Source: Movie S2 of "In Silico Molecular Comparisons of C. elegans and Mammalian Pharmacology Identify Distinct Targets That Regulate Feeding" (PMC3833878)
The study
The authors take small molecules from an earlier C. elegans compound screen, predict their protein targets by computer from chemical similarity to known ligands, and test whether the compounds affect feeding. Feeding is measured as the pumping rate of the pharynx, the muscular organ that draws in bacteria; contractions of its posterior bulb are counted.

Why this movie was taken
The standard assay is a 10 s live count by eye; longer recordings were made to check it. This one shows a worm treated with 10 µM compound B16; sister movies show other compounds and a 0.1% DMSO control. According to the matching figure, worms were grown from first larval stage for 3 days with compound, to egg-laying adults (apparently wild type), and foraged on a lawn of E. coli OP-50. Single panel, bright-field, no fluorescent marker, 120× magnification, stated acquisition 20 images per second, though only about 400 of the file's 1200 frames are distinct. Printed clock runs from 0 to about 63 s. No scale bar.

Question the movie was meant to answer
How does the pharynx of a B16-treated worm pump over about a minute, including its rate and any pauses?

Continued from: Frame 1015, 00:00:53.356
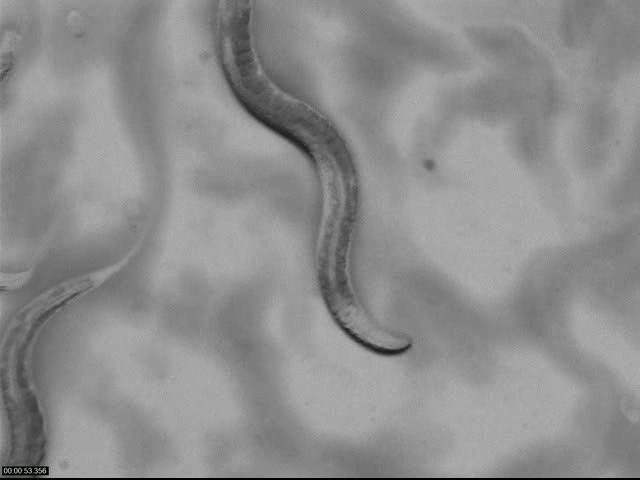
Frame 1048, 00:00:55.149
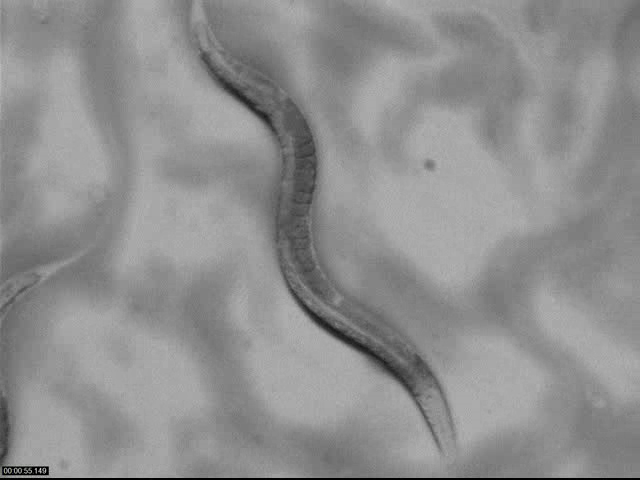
The worm comes out of its slow run and speeds up, so the sluggish rhythm after the fourth retreat was temporary rather than a progressive failure of drive or muscle. Its curled nose straightens by about 53.7 s and swings to the opposite side by 54.5-54.8 s, faster than its recent roughly 5 s head cycle. Meanwhile, the gut front and mid-body pale spot advance about two body widths per second, double the previous pace. Rhythm and propulsion recover together, as expected if AVB-driven B-type motor activity rises again, though the cause is not visible.

The dark compartments form a clear single-file stack with persistent cross-walls, ending abruptly at the pale spot about a third of the way back from the nose. This fits the front gonad arm's oocytes ending near its bend.

Six or seven normal fed pumps would fit. The terminal bulb turns with the head and its grinder mark fades, so strokes cannot be counted in this stretch and it is unknown whether pumping changes as the worm speeds up.

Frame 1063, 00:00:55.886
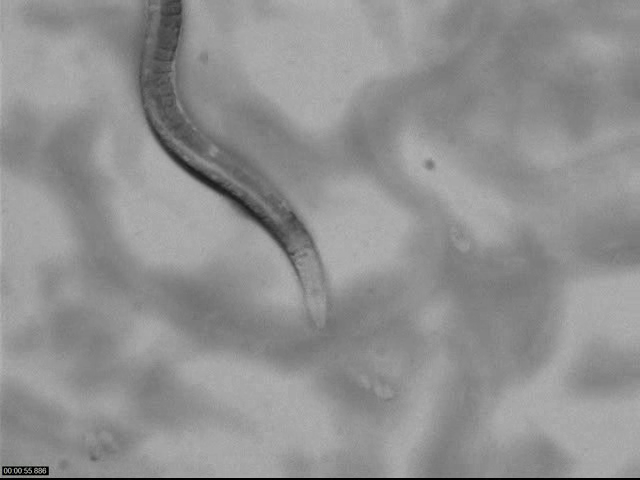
The worm's recovered forward run stalls within about 0.3 s, and its head then makes a quick side-to-side movement of its own. Relative to the eggs, the mid-body pale spot and the front of the gut gain only about half a body width. Most of that comes before about 55.4 s, then the spot barely moves, with no clear backing. The nose curls to one side by about 55.5 s and swings back by 55.8 s, while the trunk bends stay put.

This flick is faster than the crawling rhythm and does not pass down the body, so it is probably a local foraging movement. From other work, RMD head motor neurons and IL1 and OLQ sensory neurons shape such movements, so fine head control seems intact under B16. No neighbour is near the nose to explain the stall.

The marks just ahead of the gut lie inside the terminal bulb and probably include the grinder. Only two or three normal fed pumps would fit, too few to count a rhythm.

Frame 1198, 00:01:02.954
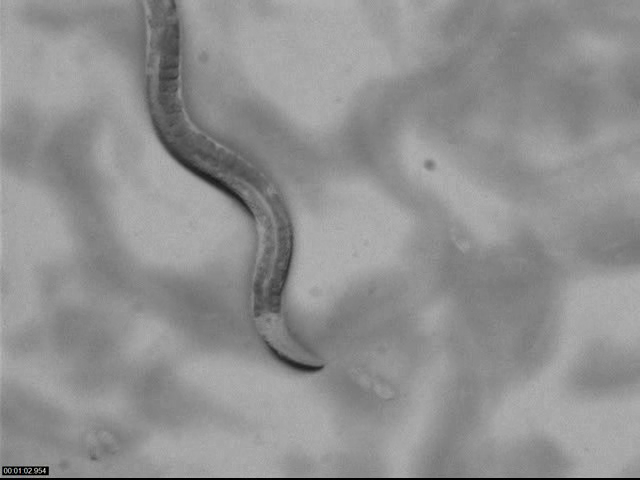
The worm keeps pumping while it turns its stall into a fifth, slow retreat. From about 55.9 to 59 s the grinder mark inside the terminal bulb moves toward and away from the gut front and changes width about 3.5 times per second, roughly 210 per minute. The gut behind the bulb shows no such rhythm. About 11 strokes fit these 3 s, with no long pause evident, so backing this slowly does not stop the pump. The rate is within the usual fed range, though from one treated worm it cannot show whether B16 slowed it.

By about 59.5 s, the pale mid-body spot and the gut front have slipped back nearly one body width. Meanwhile the head straightens into line with the trunk, then curls to the other side. By 60.6 s the body is advancing again, fastest up to about 61.8 s. The head then swings across once more, and the front of the gut follows it into the turn. No neighbour is near, so this switch was probably spontaneous dwelling behaviour.

After about 59 s the grinder mark fades as the head rolls, so pumping during the final advance is not counted. The worm's adult size and probable oocyte stack also suggest that B16 did not abolish feeding during growth.

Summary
The pharynx pumps bacteria into the gut: its corpus and terminal bulb contract and relax, and the grinder breaks up the food. From other work, MC neurons, M3 neurons and serotonin tune this rhythm. Where its grinder could be followed, this B16-treated worm pumped at roughly 210–240 strokes per minute. Dark spots in the mid-pharynx, probably food, also seemed to move toward the bulb.

The worm crawled forward from 0 s, dwelled and backed briefly near 9–10 s, then ran forward again by 16.2 s. It met a neighbour at 17.7 s and backed off, then retreated again after near-contact at 23.5 s. After forward runs and sharp turns from 28 to 38 s, it backed without contact at about 38–40, 45–47 and 57–59 s, recovering each time. Head bending slowed at about 48–53 s, then sped up. It was crawling forward at the end.

Steering, reversal, propulsion and pumping therefore all worked under B16. The cause of each switch, and any drug contribution, remains unseen.

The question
This movie answers the question in part. The grinder moves rhythmically inside the terminal bulb at about 4 strokes per second at 7.6–9.2 s, and about 3.5 per second at 49.2–52.6 s and 55.9–59 s (fairly sure). That is roughly 240, 210 and 210 pumps per minute, all within the usual fed range; the short windows leave an error of about 10–20 per minute, so the difference may not be real. No long pause is evident within these 8 s, which include slow crawling and a slow retreat. The other 55 s cannot be counted, because the head turns, rolls or leaves focus, so pauses there are not excluded. Views 0.1 s apart give two or three per pump, and a true rate above about 330 would look the same, but that exceeds the usual ceiling. In the DMSO movie, one 2 s stretch gave about 280 per minute, near the limit of this sampling. One worm in each movie cannot show that B16 slows pumping.

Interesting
1. Reversals occurred both with and without a neighbour at the nose. I saw six, counting the early one near 9 s; two followed contact or near-contact. Touch reflex and spontaneous dwelling may both operate (moderately sure they are mixed). Eyelash nose-touch tests and reversal counts in isolated B16 and DMSO worms would separate them.

2. Head-bend rhythm and speed fell together at about 48–53 s, from roughly 0.4 to 0.2 cycles per second, yet the pharynx still pumped at about 210 per minute, and did so again during the slow retreat at 57–59 s. Feeding therefore seems only loosely tied to crawling (moderately sure). Longer high-speed grinder imaging with body tracking, in B16 and DMSO worms, would show whether pumping changes with locomotor state.

3. Dark compartments formed a persistent single-file stack ending at a pale spot, probably oocytes near the gonad bend (fairly sure). Their number might reflect age, sperm supply or feeding, but a B16 effect is only a guess. DIC counts of oocytes and embryos in age-matched B16 and DMSO worms would test it.

